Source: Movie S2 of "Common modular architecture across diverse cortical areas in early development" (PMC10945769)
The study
The authors image spontaneous neural activity in several sensory and association areas of the cortex of young ferrets, before eye and ear canal opening, to compare how activity is organised in the different areas.

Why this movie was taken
It is the example recording from posterior parietal cortex (PPC), an association area; companion movies show other areas. Ferret kits were P21-24, lightly anaesthetised with isoflurane, in a quiet, darkened room with no designed stimulus. Neurons express the calcium sensor GCaMP6s from a virus injected 7 to 10 days earlier. The film is widefield epifluorescence through a cranial window, so it reports pooled signal from local populations, not single cells. One greyscale panel shows ΔF/F: brighter means fluorescence above baseline, reporting higher calcium. Expression is limited to the injected region, so parts of the frame may carry no signal. Acquired at 15 Hz; 10 s shown at real-time speed (151 frames, about 0.067 s apart). Scale bar 1 mm.

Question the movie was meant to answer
What does spontaneous activity look like in space and time across the surface of this cortical area?

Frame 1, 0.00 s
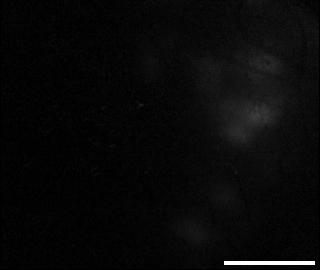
The posterior parietal cortex filmed here is an association area that will later combine visual, somatosensory and other inputs, but in this kit the eyes and ear canals are still closed, so its activity must arise largely without patterned vision or hearing. Excitatory neurons in its upper layers contact one another through local recurrent synapses, with inhibitory interneurons limiting the spread. In ferret visual cortex of similar age, such circuits are thought to turn weak, unstructured drive into patchy, modular activity; whether association cortex does the same is what this recording can probe. When neurons spike, calcium enters and GCaMP6s brightens within a few hundred milliseconds, then fades over a second or so, so each patch reports the recent summed firing and neuropil activity of many cells.

At this moment the network is mostly quiet but not silent. A few neighbouring populations carry weakly raised calcium: the strongest pair merges into a domain roughly half a millimetre across, with fainter patches about 0.5 to 1 mm or more away and darker cortex between. One frame cannot say whether this is a beginning event or the slow calcium tail of an earlier one. The dark remainder may be inactive or simply lack the sensor.

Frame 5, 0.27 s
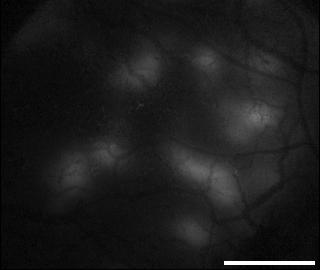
The faint activity at the start was the opening of an event: within about a quarter of a second, populations across some 2 mm of parietal cortex are recruited into one modular pattern. The right-hand domains lead. Patches below and to their upper left strengthen next, then the far-left pair appears by 0.13 s and is strong by 0.20 s, so that side was inactive rather than lacking sensor. A small upper domain lights up abruptly at 0.27 s, and the leading right-hand domain jumps with it while growth at the other sites slows.

Recruitment jumps to separate patches while the cortex between rises only slightly, although one lower domain also extends locally into an elongated band. This fits short-range recurrent excitation igniting groups of neurons, with inhibition probably keeping their flanks quiet. Long-range axons or shared thalamic input could link distant patches; the movie cannot separate these. Uneven sensor expression could deepen some gaps, and GCaMP6s's slow rise blurs the true firing order.

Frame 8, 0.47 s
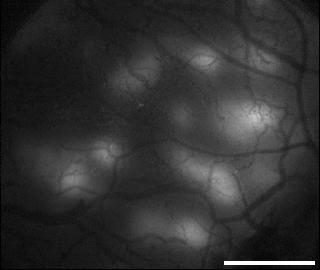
The event enters a second step of recruitment, so the slowing I noted at 0.27 s was only a pause in the first wave. Most domains brighten again until 0.40 s, several of them nearly doubling, then nearly level off, suggesting that calcium entry is coming into balance with its removal. The upper-left domain gains only about a quarter, so its neurons contribute little to this step.

New populations join at 0.33 to 0.40 s: a small, faint patch in the previously quiet centre, and fainter flanks that widen the lowest domain and the far-left pair leftward. The original cores stay in place and remain brightest, so this looks like added recruitment around fixed modules rather than a wave moving across the cortex.

Cortex between modules also rises, especially on the right, where vessels now stand out as absorbing shadows. Weak firing or active axons and dendrites could contribute, as inhibition limits but does not abolish activity there; scattered light from the bright domains adds to it.

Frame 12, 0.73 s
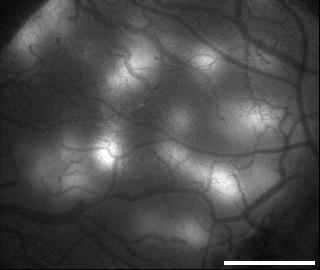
A fresh burst of firing begins before the first has cleared, and it favours different modules. Populations at the upper-left window edge switch on strongly by 0.53 s, so that dark corner was inactive rather than lacking sensor. From 0.60 s the upper-left domain and the upper member of the far-left pair climb steeply, and the latter spreads upward. The elongated lower band rebrightens from 0.60 s, including its upper-left end, and the central patch follows by 0.73 s.

The first-wave leaders are left out at first. The leading right-hand domain stays level from about 0.40 to 0.67 s and starts to gain again only at 0.73 s, while the lowest domain and the lower member of the far-left pair hold their level and lose contrast as cortex around them brightens. Firing there has probably dropped without stopping, or calcium is clearing beneath scattered light from the new burst. The upper member of the far-left pair, under half a millimetre away, meanwhile doubles: neighbouring modules can be driven separately. Synaptic depression or adaptation may restrain recently active groups, but different input could also reweight the pattern.

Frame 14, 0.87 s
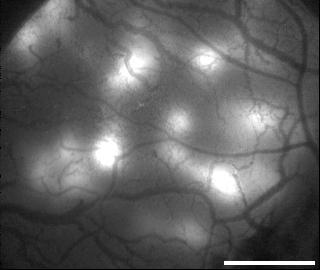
The second burst intensifies and now pulls in the central population fully. This patch, about 0.3 mm across and faint until 0.67 s, climbs through 0.73 and 0.80 s and makes its largest jump by 0.87 s. Its nearest neighbour, the upper-left end of the elongated band, gains no more than the cortex around it, so simple spread from that neighbour is unlikely. More probably, distributed input pushed the central neurons past the point where their recurrent excitation amplifies firing.

The upper-left domain, the small upper domain, the upper member of the far-left pair and the lower-right core of the band also climb together, implying renewed firing at sites over a millimetre apart. Some cores now saturate the display, hiding their true peaks. The band is therefore not one unit: its two ends diverge.

The leading right-hand domain, level until 0.67 s, is also rising again, so whatever held it back was brief. The lowest domain gains no more than its surroundings, so recruitment is still selective. The lower far-left region brightens mainly along its upper and left flanks, where its first-wave core was not.

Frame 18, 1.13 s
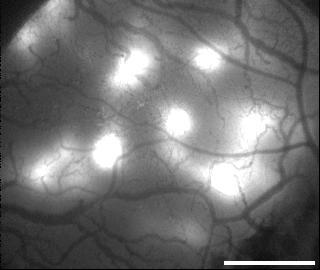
The second burst has now fully re-engaged the leading right-hand domain, which stalled from about 0.40 to 0.67 s. Its population climbs to display saturation by about 1.0 s and, by 1.13 s, the activity extends downward toward the lower-right core. Synaptic depression or adaptation, if it held these neurons back, was therefore overcome within about a second of their first firing. The one-sided growth suggests neighbouring neurons are joining, though scattered light contributes.

The central population rises steeply to display saturation by about 1.0 s, yet the upper end of the elongated band, only about 0.4 mm away, stays nearly flat. Local inhibition could hold it down, or it may simply receive less drive.

In the lower far-left region, activity concentrates along its outer upper-left side, with a compact core emerging by 1.07 s, so this broad region contains separately recruitable groups. The lowest domain now starts to fade: burst strength alone does not recruit every module.

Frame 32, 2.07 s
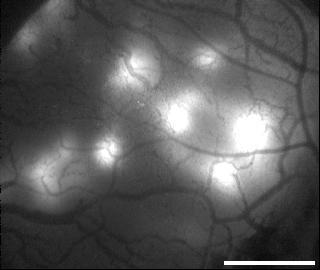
The second burst makes a last expansion before it peaks at about 1.27 s: at 1.20 s an oblique strip some 1.5 mm long brightens, from beside the upper-left domain through the central population to the elongated band, whose upper end now joins. Most modules then wind down. The small upper domain and the upper member of the far-left pair dim steadily over the next 0.8 s, a pace that fits GCaMP6s releasing calcium after firing has largely stopped, and the lowest domain nearly reaches background.

Firing then breaks out again at 1.67 s in separate small sites, chiefly the lower side of the lower far-left region and a patch about 0.3 mm across between the upper-left domain and the central population. From that patch activity steps sideways: cortex on the central population's upper-right flank lights at 1.80 s, and tissue farther along at 1.93 to 2.07 s, some 0.6 mm on, while the starting patch already dims. The leading right-hand domain also broadens after about 1.7 s.

Such a slow advance, about 2 mm per second, suggests local recurrent excitation drawing in rested neighbours while fatigue or inhibition quiets the earlier cores. Fresh input moving across those sites would look the same.

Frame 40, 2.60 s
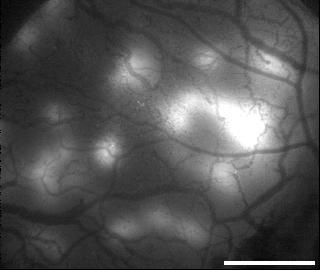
A third wave of recruitment begins, drawing mainly on populations quiet during the second burst. A patch between two upper-right vessels strengthens weakly from about 2.1 s and steeply from 2.33 s, when a small patch above the far-left group also appears. By 2.40 s, a chain of three patches lights up in the lower cortex, apparently including the territory of the long-fading lowest domain, together with a faint patch in the lower-left corner. These sites lie up to about 3 mm apart and jump within roughly 0.1 s, too fast for local spread, so shared or widely distributed input is likelier. Long-range axons could help, although in ferret visual cortex they are still poorly developed this early (PMC11109213).

Local extension continues at its own slower pace: the advance along the central population's flank moves on at 2.13 s and reaches the leading right-hand domain at 2.40 s. They form an arch around cortex that stays comparatively dim, perhaps held down by inhibition or lacking drive.

The lower-right core, upper domains and original central core fade meanwhile. This handover fits recently active circuits being fatigued while rested ones remain excitable, though input shifting between modules could produce it too.

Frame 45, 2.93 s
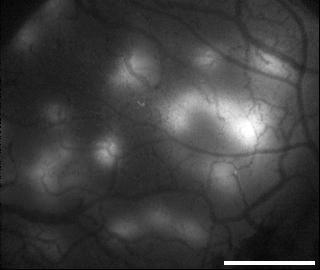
The third wave now stops across the whole network, with no new population joining. Both the modules that had been active for over a second and the lower chain and upper-right patch, recruited only about half a second ago, dim together and smoothly. This pace fits GCaMP6s releasing calcium after firing has sharply dropped.

Because recently recruited groups fade alongside long-active ones, local fatigue alone is a weaker explanation for this ending than for the earlier handovers. Withdrawal of shared drive or a network-wide rise in inhibition would fit better, though the movie cannot tell them apart.

The leading right-hand domain retreats from a broad saturated area to a compact lower core. Part of that shrinkage is the decaying signal falling below the display ceiling, so the core probably just held the most calcium. The arch keeps its shape and the pocket beneath it stays dim, so the modular layout outlasts the firing as a fading calcium imprint.

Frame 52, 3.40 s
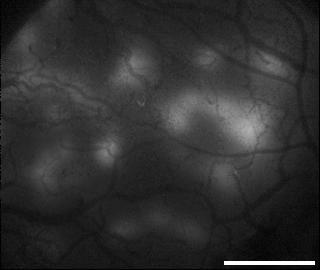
A new event starts in the far-left cortex while the rest of the network is still clearing calcium. From about 3.20 s, a previously dim band between the window-edge populations and the small patch above the far-left group brightens steadily. By 3.40 s it runs more than a millimetre inward from the edge, with tortuous vessels standing out as absorbing shadows. The window-edge population also gains signal and extends toward it by 3.33 s. Vessel motion or blood-volume change could exaggerate this vessel-edged shape, but brightening of the adjoining window-edge tissue favours firing.

Elsewhere the arch, upper domains and lower chain keep their shapes and fade together, consistent with calcium removal without renewed firing. The dim pocket under the arch persists, so this layout is still a fading imprint.

The network-wide silence I inferred at 2.93 s was therefore brief. If inhibition or lost drive ended the third wave, it did not stop this side restarting within about 0.3 s, probably because its neurons were rested or newly driven.

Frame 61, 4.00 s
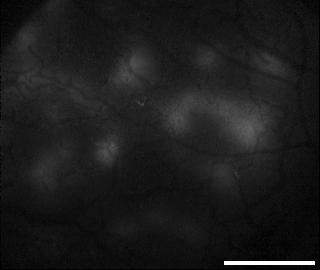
The network falls quiet, and the far-left restart dies out without recruiting its neighbours. The band and the window-edge population stop gaining and dim over the next 0.6 s, with no new patch appearing beside or beyond them. That side's drive was probably too weak or brief to ignite the wider circuit, or the surrounding modules were still depressed or inhibited after three waves. Its signal decays with a time constant close to 1 s, the same as the arch and other modules clearing beside it, so the restart is best read as real firing that covered more than a millimetre for only about a fifth of a second. A blood-volume change could add to it but need not explain it.

Elsewhere, calcium clearance dominates. The arch roughly halves in displayed brightness while keeping its outline and dim pocket, a pace expected of GCaMP6s after firing stops. The lower chain, weaker to begin with, nearly disappears. Signal between modules also falls and vessel shadows lose contrast with it, so that haze followed network activity, whether as weak firing, neuropil calcium or scattered light.

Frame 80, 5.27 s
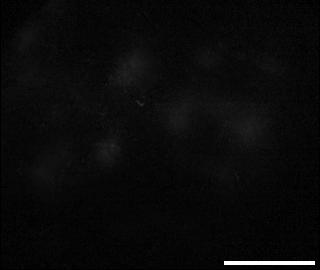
The parietal network stays silent through this interval, with no population restarting and calcium clearing everywhere. All the domains dim smoothly and together, roughly in line with GCaMP6s decay after sustained firing, though sparse residual spiking could hide within the tail. The lower chain and far-left band, already weak, sink to near background first. The bridge of the arch then becomes hard to see, leaving its two feet, the upper-left domain and a compact patch toward the far left as faint remnants. These cores probably just held more calcium when firing stopped.

The arch has now shown no renewed firing for over two seconds, whereas the leading right-hand domain re-engaged within about a second during the earlier waves. Fast synaptic depression alone is therefore a less convincing explanation for this pause. Slower adaptation, lasting inhibition or simply absent drive would each fit, and the movie cannot separate them. Activity here thus comes as a multi-wave episode followed by quiet.

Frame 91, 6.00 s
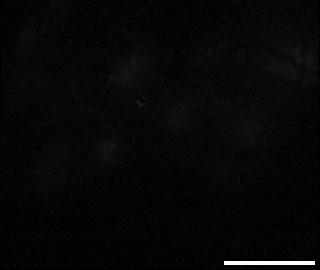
The network's silence is probably ending at its upper-right margin, where a faint signal appears between 5.73 and 5.87 s and is still there at 6.00 s. It spans roughly half a millimetre around dark vessel lines, from beside the upper-right patch recruited in the third wave out to the window edge. A rise within about 0.13 s fits GCaMP6s responding to renewed firing, but the signal is weak and vessel-edged, so vessel motion or a blood-volume change could contribute.

The leading right-hand domain, nearly a millimetre away, keeps fading with the other old cores, and no visible activity bridges the gap. The new firing, if real, is therefore not local spread from that domain. These margin neurons were less engaged earlier, so they may be more excitable, or new input may have reached them first. As the far-left restart showed, such a local ignition may go no further.

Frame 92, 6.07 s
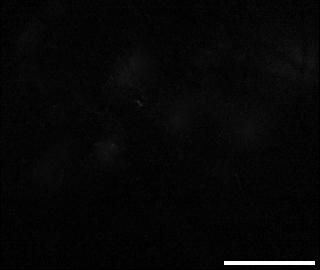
The network does not build on the faint signal at its upper-right margin: over this single 0.07 s frame the patch gets slightly weaker and recruits no neighbour. Sustained firing would probably have kept GCaMP6s rising for another few frames, so this was at most a brief, weak burst in a small group of neurons. The loss is only several percent, about what GCaMP6s should shed in one frame once firing stops, so the simplest reading is that calcium there has begun to clear, though a step this small is close to the frame-to-frame noise. Whether the silence is ending remains open.

Elsewhere the old cores, including the two feet of the arch, the upper-left domain and the far-left patches, persist as very faint remnants in their original places. They show no renewed rise, so the quiet state continues, with residual calcium still marking the modules that were active earlier.

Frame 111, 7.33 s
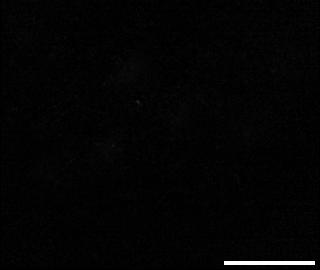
The parietal network stays silent, and the weak activation at its upper-right margin dies out without igniting anything. Its signal fades steadily, is barely visible by 6.93 s and is lost in noise by 7.33 s. That smooth decline, with a time constant a little under a second, is close to that of the leading right-hand domain and fits GCaMP6s clearing calcium after one brief, weak burst, although a slow blood-volume change remains possible.

The older cores also dim in place. The leading right-hand domain nearly vanishes, while the upper-left domain and compact far-left patch linger faintly and outlast the margin, though all three looked similarly bright at 6.07 s. A heavier calcium load from prolonged firing could slow their clearance, but sparse residual spiking would look similar.

More than four seconds after the third wave ended, recovery from fast depression should be well advanced, so missing or insufficient drive, or slower adaptation, probably keeps the circuit quiet.

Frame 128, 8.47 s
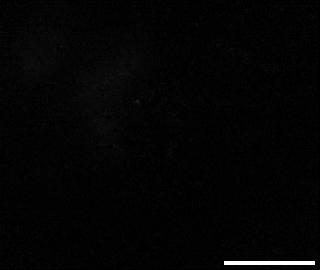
The parietal network stays silent for about another second while the last calcium remnants fade, then a new event ignites in its upper-left part. No rise is visible at 8.27 s, but by 8.47 s two groups carry raised calcium: an elongated domain over a millimetre long, which begins first with a trace of signal at 8.40 s, and a patch about half a millimetre across near the upper-left window edge. Such abrupt brightening over broad tissue fits renewed firing, still weak or only just beginning to register in GCaMP6s.

The elongated domain overlaps the upper-left domain but is strongest in cortex between it and the compact far-left remnant, so the network is not simply reactivating its old cores. Darker cortex separates the two groups, suggesting modular recruitment again. They start about one frame apart, so shared input or fast lateral connections could link them.

The right-hand modules remain quiet despite a similarly long rest, so recovery alone does not trigger firing; local drive or excitability probably selects this side.

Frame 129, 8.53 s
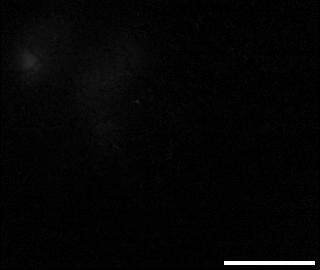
The new event is real and now focuses on one group of neurons. Within the patch near the upper-left window edge, a compact core about 0.2 mm across brightens sharply in a single 0.07 s frame, at the spot that was already strongest in that patch at 8.47 s. A jump this fast and local fits many neurons firing nearly together, and is too abrupt for a blood-volume change. Recurrent excitation probably amplifies firing where the initial drive was strongest, but a focal input would look the same. The weaker halo around the core could be neuropil calcium, less active neighbours or scattered light.

The elongated domain, roughly 0.8 mm away, gains by a quarter to a half while the core triples, and stays diffuse. It was the first of the two to show signal, so an earlier start has not made it fire harder, and any shared input has not driven the two groups equally. Cortex between them stays comparatively dark, with no sign of a spreading wave, and the right-hand modules remain silent.

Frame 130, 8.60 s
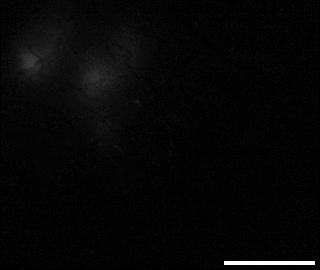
The elongated domain now joins the event, and its neurons break up into separate groups instead of firing as one unit. In a single 0.07 s frame, a focus about 0.3 mm across brightens clearly in its middle, its upper end rises more weakly about half a millimetre away, and its lower end hardly changes. Broad, weak drive is probably being sharpened into modules, with recurrent excitation amplifying some groups while inhibition restrains tissue between them, though patchy input would look the same.

The window-edge core also keeps climbing, and weaker signal grows on its upper-right side. Dark vessel lines now cut across that side, so part of the core's angular outline is absorption by blood rather than a neuronal boundary.

The divergence I stressed at 8.53 s was mostly a lag of about one frame. The new focus lies some 0.75 mm from the edge core across darker cortex, so shared input or fast lateral axons remain likelier than a continuous wave. The right-hand modules stay silent.

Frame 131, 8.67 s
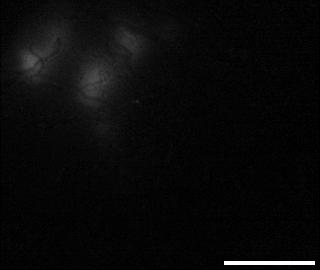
The event recruits a third group: neurons at the upper end of the elongated domain, weak at 8.60 s, brighten abruptly into a distinct patch about 0.3 mm across, at the upper margin of the old upper-left domain. Sharp rises have now stepped from the window-edge core to the middle focus to this patch, roughly one frame apart. That order could reflect excitation relayed through lateral axons, at very roughly 10 mm/s, near the slow end of the linear waves measured in ferret visual cortex before eye opening (PMC12160389). However, all three sites already carried weak signal at 8.47 s, and the elongated domain showed it first, so shared drive crossing each group's firing threshold at slightly different times fits at least as well.

Distance alone does not decide who joins: the lower end, as close to the middle focus as the new patch is, gains far less. Inhibition or weaker input may hold it back.

The middle focus also strengthens and widens downward, and the edge core's upper-right flank rises with vessel shadows sharpening across it, so local neighbours are probably joining. Cortex between the three groups stays comparatively dim, and the right-hand modules remain silent.

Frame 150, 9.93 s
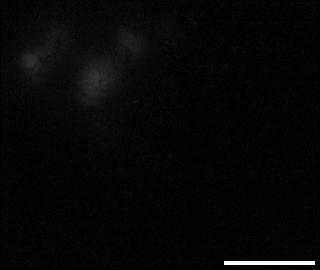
The upper-left event stops after a single wave, and by 9.93 s its neurons are mostly clearing calcium. All three groups are near their peak by 8.87 s, about 0.4 s after onset. The middle focus gains most and overtakes the window-edge core, then holds its brightness to about 9.07 s while the other two begin to slip, so its neurons probably fired slightly longer or more strongly. Late recruitment is weak: a faint patch beyond the upper-end group brightens by 8.87 s, and the lower end of the elongated domain gains only a little.

From about 9.07 s every group dims smoothly in place, at a pace that fits GCaMP6s decay after firing has largely stopped. Inhibition or lost drive could end all the groups together; the movie cannot tell which.

Unlike the opening multi-wave episode, this event never engages the right-hand modules despite their long rest. Spontaneous activity here is thus patchy and episodic, with changing subsets of modules taking part.

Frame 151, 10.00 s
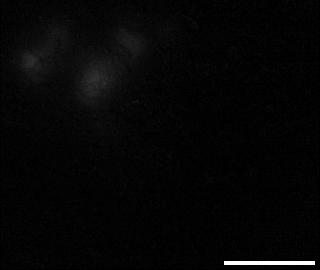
The parietal network does nothing new in this last 0.07 s: the three upper-left groups keep their places and outlines and dim only marginally, about as much as GCaMP6s should lose in one frame as calcium is cleared. No population restarts and the right-hand modules stay dark, so the recording ends in the falling phase of a single-wave event. Sparse residual spiking could still hide within this tail.

Over the ten seconds, neurons here fired in one large multi-wave episode with a brief far-left restart in its tail, a weak signal at the upper-right margin and this smaller upper-left event, with seconds of quiet after the large episode. Each strong event lit separate patches a few tenths of a millimetre across, and different subsets took part each time. Most recruitment jumped between patches, but the arch was built by a slow stepwise advance from one neighbour to the next. That fits local recurrent excitation with inhibition shaping modules before eye opening, although patterned input could produce the same layout, and two strong events are too few to show how reproducible these modules are.

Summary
Young parietal cortex probably turns weak drive into patchy firing. Local excitation would amplify small groups while inhibition limits their flanks, and GCaMP6s reports their pooled calcium. An event already beginning at 0.00 s recruits separate modules across some 2 mm by 0.27 s. A second burst (about 0.5 to 1.3 s) favours different groups, including the upper-left and central populations, then re-engages the first leader. From 1.67 s activity creeps from neighbour to neighbour beside the central population, closing an arch by 2.40 s as a third wave (about 2.3 to 2.6 s) lights the lower cortex and other distant sites. All modules then dim together from about 2.6 to 2.9 s. A far-left restart near 3.3 s covers about a millimetre but spreads no further. Calcium clears over several seconds of quiet, with a faint upper-right signal at 5.87 s. A smaller event ignites three upper-left groups from 8.40 to 8.67 s, peaks near 8.87 s and is fading at 10.00 s. The right-hand modules, equally rested, stay silent, so rest alone does not trigger firing.

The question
Spontaneous activity in this parietal area is modular in space and episodic in time. Strong events light discrete patches, roughly 0.2 to 0.5 mm across, separated by dimmer cortex (1.13 s). Distant patches ignite within about 0.1 to 0.3 s (0.00 to 0.27 s, 2.33 to 2.40 s, 8.40 to 8.67 s) without a front crossing between them. One exception is the stepwise advance that builds the arch, about 0.9 mm in 0.7 s (1.67 to 2.40 s). Membership changes between waves and events (compare 1.13, 4.00 and 10.00 s), and quiet can last seconds. The movie answers partly: this layout is clear here, but two strong events in one lightly anaesthetised kit cannot show typical rates, reproducibility or differences between areas. Display saturation hides peaks, and widefield signal blurs module edges.

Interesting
1. Most strong modules have their nearest neighbours about 0.7 to 0.85 mm away at 1.13 s and 0.55 to 0.75 mm away at 10.00 s, but some lie only 0.45 mm apart and one 1.2 mm. Such a loose scale is near the roughly 1 mm reported across young ferret areas, parietal included (PMC11795307), and could be set by local excitation and inhibition. Moderately sure; test with spatial autocorrelation across many events, and by altering inhibition locally.

2. The three foci of the last event lie about 0.25 to 0.4 mm from the nearest earlier cores, and two of them fall in cortex that the 3.3 s restart had also engaged. Patterns may therefore shift across the tissue rather than reuse fixed columns. Fairly sure of the positions, unsure of the meaning; test with long recordings, pattern correlations and cellular two-photon imaging.

3. The advance that builds the arch, at about 1 to 2 mm/s, is far slower than the linear waves of young ferret visual cortex (median 32 mm/s, PMC12160389). It may be neighbours igniting in turn as each group tires, or input drifting. Sure it happened, unsure of the cause; test by silencing one site on the path.

4. Modules hand over separately during the first 2.3 s, but old and newly recruited ones stop together at about 2.6 to 2.9 s. A network-wide rise in inhibition or loss of shared drive could end episodes. Tentative; test by recording interneurons and thalamic input together, then silencing each.

